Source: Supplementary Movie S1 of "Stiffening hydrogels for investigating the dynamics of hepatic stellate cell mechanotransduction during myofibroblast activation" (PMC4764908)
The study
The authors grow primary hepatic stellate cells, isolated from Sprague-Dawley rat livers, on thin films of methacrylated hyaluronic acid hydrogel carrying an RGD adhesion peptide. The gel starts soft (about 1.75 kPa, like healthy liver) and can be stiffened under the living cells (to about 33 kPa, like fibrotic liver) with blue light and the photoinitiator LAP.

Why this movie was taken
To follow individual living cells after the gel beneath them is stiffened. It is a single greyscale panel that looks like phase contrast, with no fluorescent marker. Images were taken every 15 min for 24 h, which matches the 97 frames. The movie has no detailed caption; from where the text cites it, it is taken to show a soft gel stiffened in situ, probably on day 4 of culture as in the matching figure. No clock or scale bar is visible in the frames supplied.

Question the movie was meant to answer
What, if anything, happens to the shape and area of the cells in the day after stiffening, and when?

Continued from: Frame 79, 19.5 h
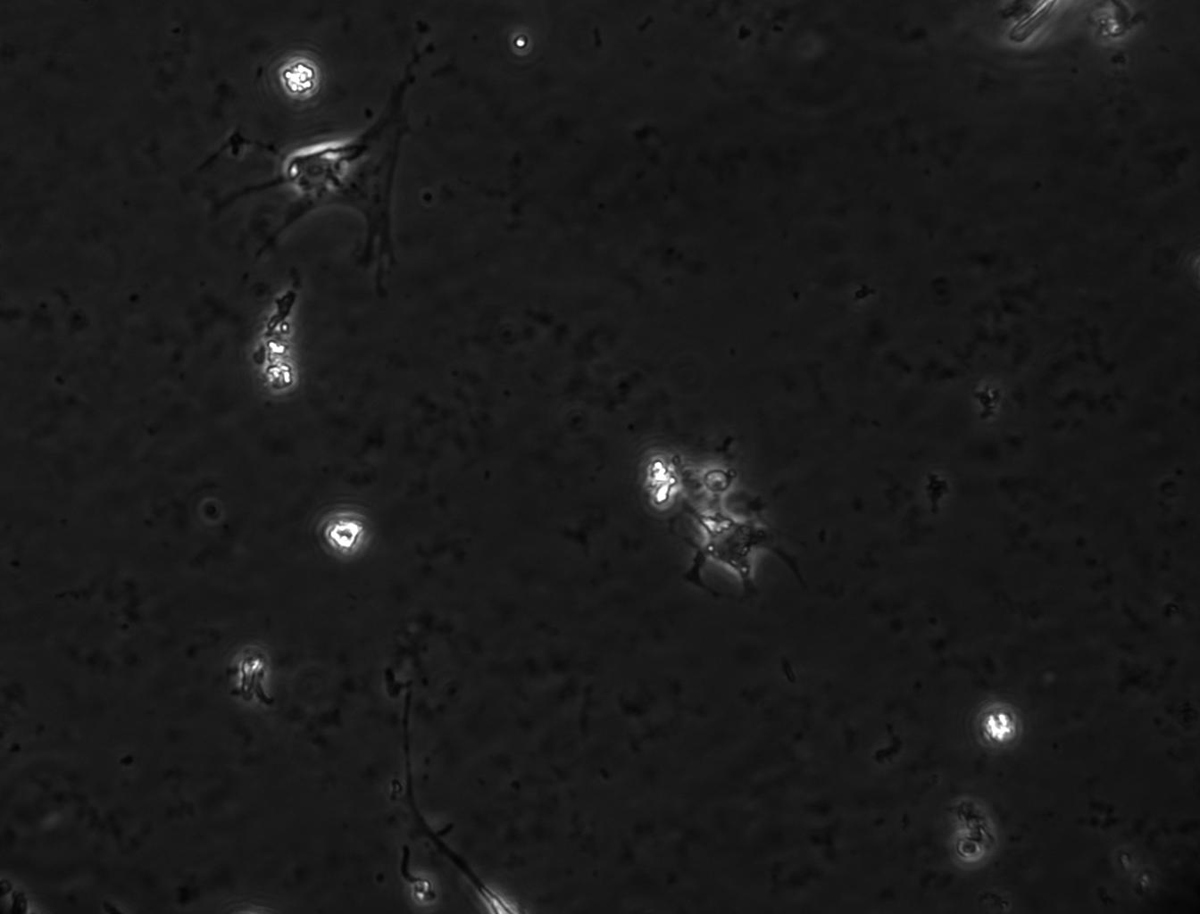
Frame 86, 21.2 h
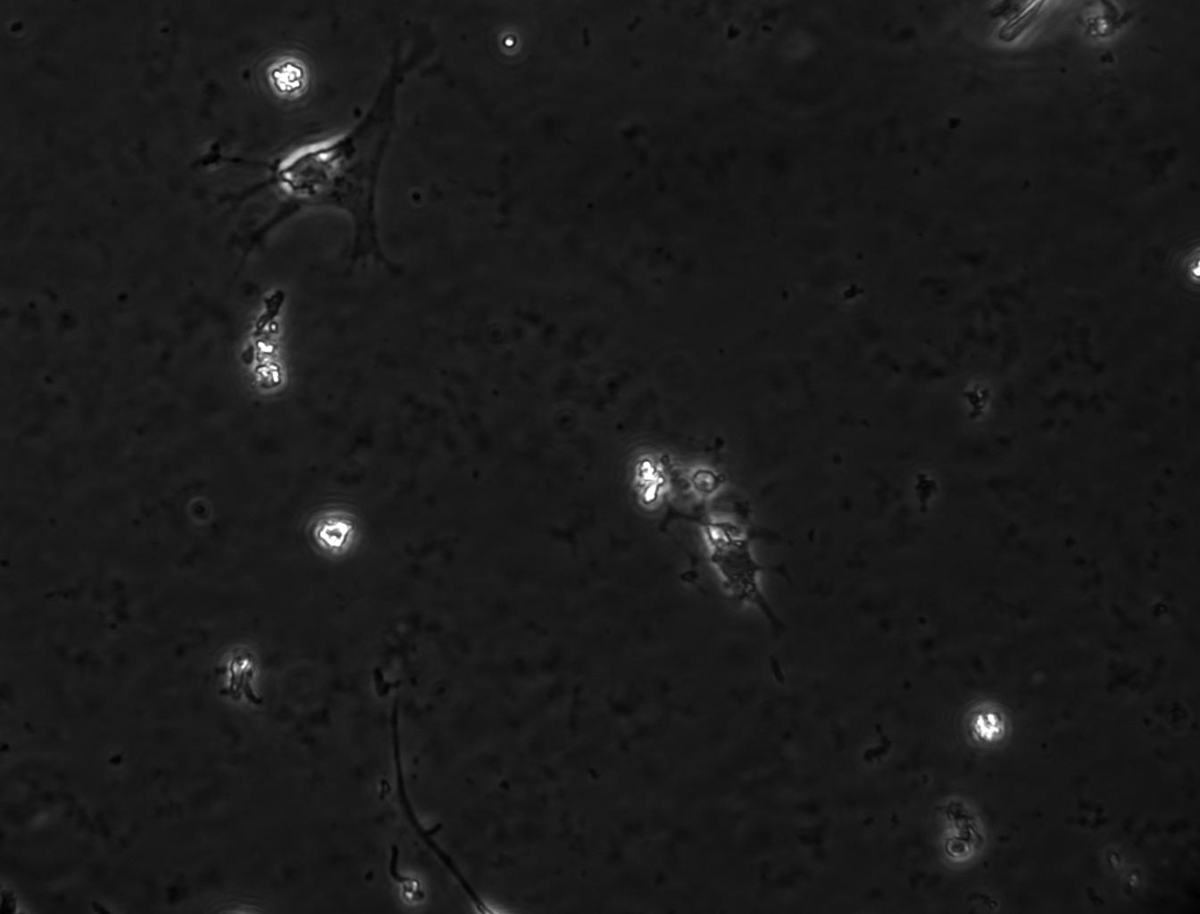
The large, formerly round cell now rearranges its anchors without clear further area gain, which supports the levelling-off I suggested. Its downward arm draws in the longer prong by about 20.5 h, then splays into a short, broad foot, while the lower-left arm thickens. The dark mass on the opposite side stays tied to the body by the beaded link, which pulls out into a thin, straight thread by about 20.75 h and shows that a retracting process can stay connected for hours. The refractile upper margin persists, consistent with sustained tension.

In the central pair, the mobile half does not keep its many-footed respreading. It loses its lower-left foot, leaving a remnant, and from about 20.5 h tapers into one longer process on the far side from its still partner, probably repolarising.

The spindle-shaped cell is almost out of view by 21.25 h, and its thread's tip slips slightly from the old remnants, so that anchor is probably yielding. Compact cells remain unresponsive.

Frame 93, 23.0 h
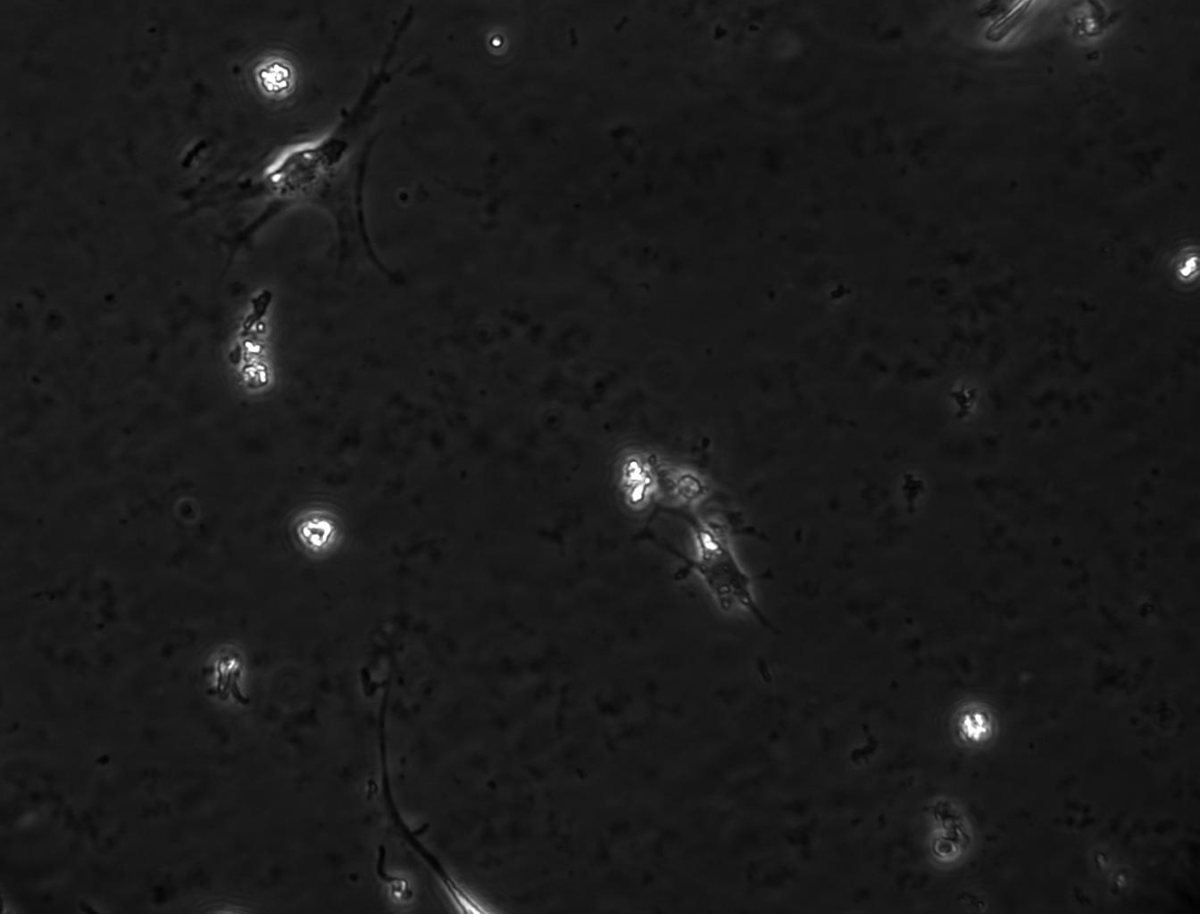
The large, formerly round cell is remodelling its spread footprint, and its sheet-like side now thins. From about 22.5 h the outer edge of that sheet resolves into a curved, cable-like strand running to the foot of the downward arm, whose tip reaches farther out, while the area behind it fades. Probably cytoplasm drains inward and leaves a tensioned actin bundle at the margin, although a very thin sheet could still span the gap. The upper arm narrows and looks granular. On the opposite side the link to the dark remnant is lost by about 22.5 h, while broader, faint processes fan out beside it. The cell therefore stays spread without clear further gain.

In the central pair, the mobile half slims along its long axis and reaches sideways to the remnant it had left, so it keeps polarising.

The spindle-shaped cell partly returns: its refractile body moves back along the thread, whose tip holds, so my suggestion of a yielding anchor was premature. Compact cells stay unresponsive.

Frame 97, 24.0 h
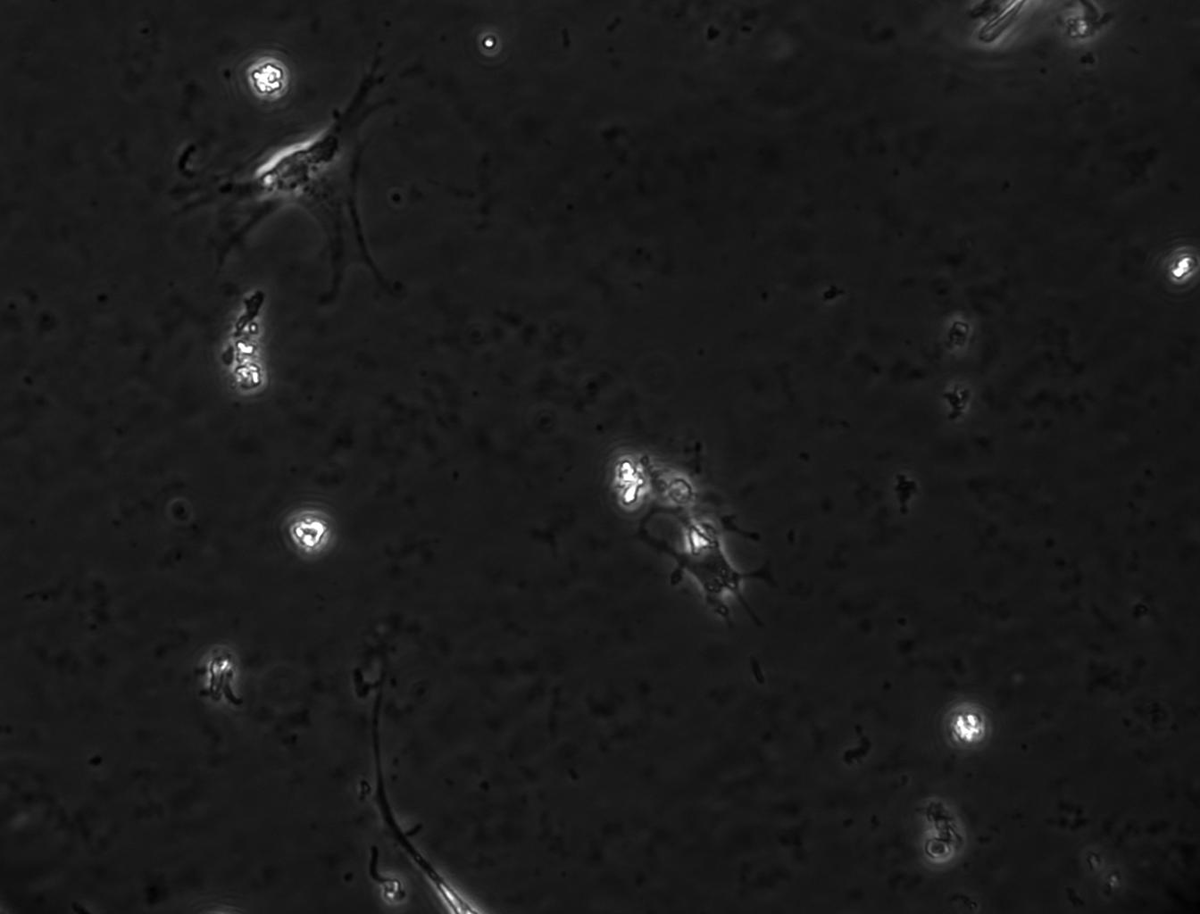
The large, formerly round cell ends the day still spread, redistributing its footprint without clear net gain. Its upper arm shortens and forks, while the inner foot of its downward arm lengthens from about 23.5 h and hooks at the tip. The cable-like outer strand straightens, and a faint web joins its base to the body, so the thinned sheet had not simply been lost. The refractile upper margin straightens, consistent with actomyosin tension across firm anchors.

In the central pair, the mobile half sends out a side process by 23.2 h, then becomes shorter and many-pointed as its tail thins. My reading that it keeps polarising did not hold.

The spindle-shaped cell creeps slightly farther back along its anchored thread, and the compact cells remain unchanged. Over 24 h, then, attached cells remodelled from the first hours, but only one clearly gained lasting area. Its footprint, traced by eye, was about 1.3 times its starting size by 3 h, 1.7 times by 9 h and twice by 15 to 17 h, with little clear change afterwards. Without an unstiffened control, this cannot be assigned to stiffening, and shape alone does not show myofibroblast activation.

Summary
Hepatic stellate cells presumably grip the RGD-bearing gel through integrins and pull with actomyosin. In other work, stiff matrix resists that pull, stabilising adhesions and spreading. Here the responses were uneven. The large round cell, already bearing slender processes at 0 h, lost more than half of its refractile rim by 3 h and was anchored on opposite sides by 4 h. It built a many-armed skirt by 9 h, consolidated its arms by 15 h and filled a sheet between them by about 17 h. From about 19 h it exchanged arms without clear net gain, still spread at 24 h. The triangular cell extended branched arms by 3 h, became three-pointed by 12 h, then narrowed and carried its body toward the field edge by 15 h, trailing an anchored thread. In the central cluster, one cell repeatedly extended and withdrew processes beside a still, granular partner. Compact, refractile cells hardly changed. Probably actin protrusion and myosin tension drove the remodelling, and lasting spread required anchors that held.

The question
The movie answers this partly. Anchored cells changed shape within the first hours, but lasting area gain is clear in only one, the large round cell: domed at 0 h, skirted at 9 h, many-armed at 15 h and broadly spread at 21.2 and 24 h. Its footprint, traced by eye, was about 1.3 times its starting size at 3 h, 1.7 times at 9 h and twice at 15 to 17 h, with only small, uncertain gain later. The triangular cell's gain at 12 h was gone by 15 h, and most compact cells stayed unchanged throughout. Few cells were visible, one left most of the field, and no unstiffened control or pre-stiffening period is shown. The movie therefore documents when cells changed, not that stiffening caused it or that myofibroblasts formed.

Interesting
First, compact cells with bright granules did not spread, and in most of them the granule pattern was almost identical after 24 h, whereas granules in the spreading cell rearranged within hours. One compact body only flipped among a few recurring views, as if rocking on loose attachments. They are probably inert or dying, though very quiet lipid-rich cells are not excluded. Confidence is moderate. Retinoid autofluorescence, a viability dye and adhesion staining in tracked cells would separate these.

Second, the triangular cell's thread kept a distal hold from 15 to 24 h while the body moved away and partly returned. Its tip had drawn back from the old remnants by 15 h and regrew to them by about 19.25 h. A long-lived adhesion may act as a tether, storing tension, on an arm that can still protrude. The persistence is well supported, the tension is not. Laser cutting with traction force microscopy would test recoil.

Third, retracting cells left dark or beaded remnants, and the large cell stayed tied to one by a thin, beaded link from about 19 h until about 22.25 h. Such links might hold a path for re-extension, and the central cell did reach back to a remnant by 22 h. Confidence is moderate for the remnants and the link, low for guidance. Membrane and integrin labels at faster intervals would tell.

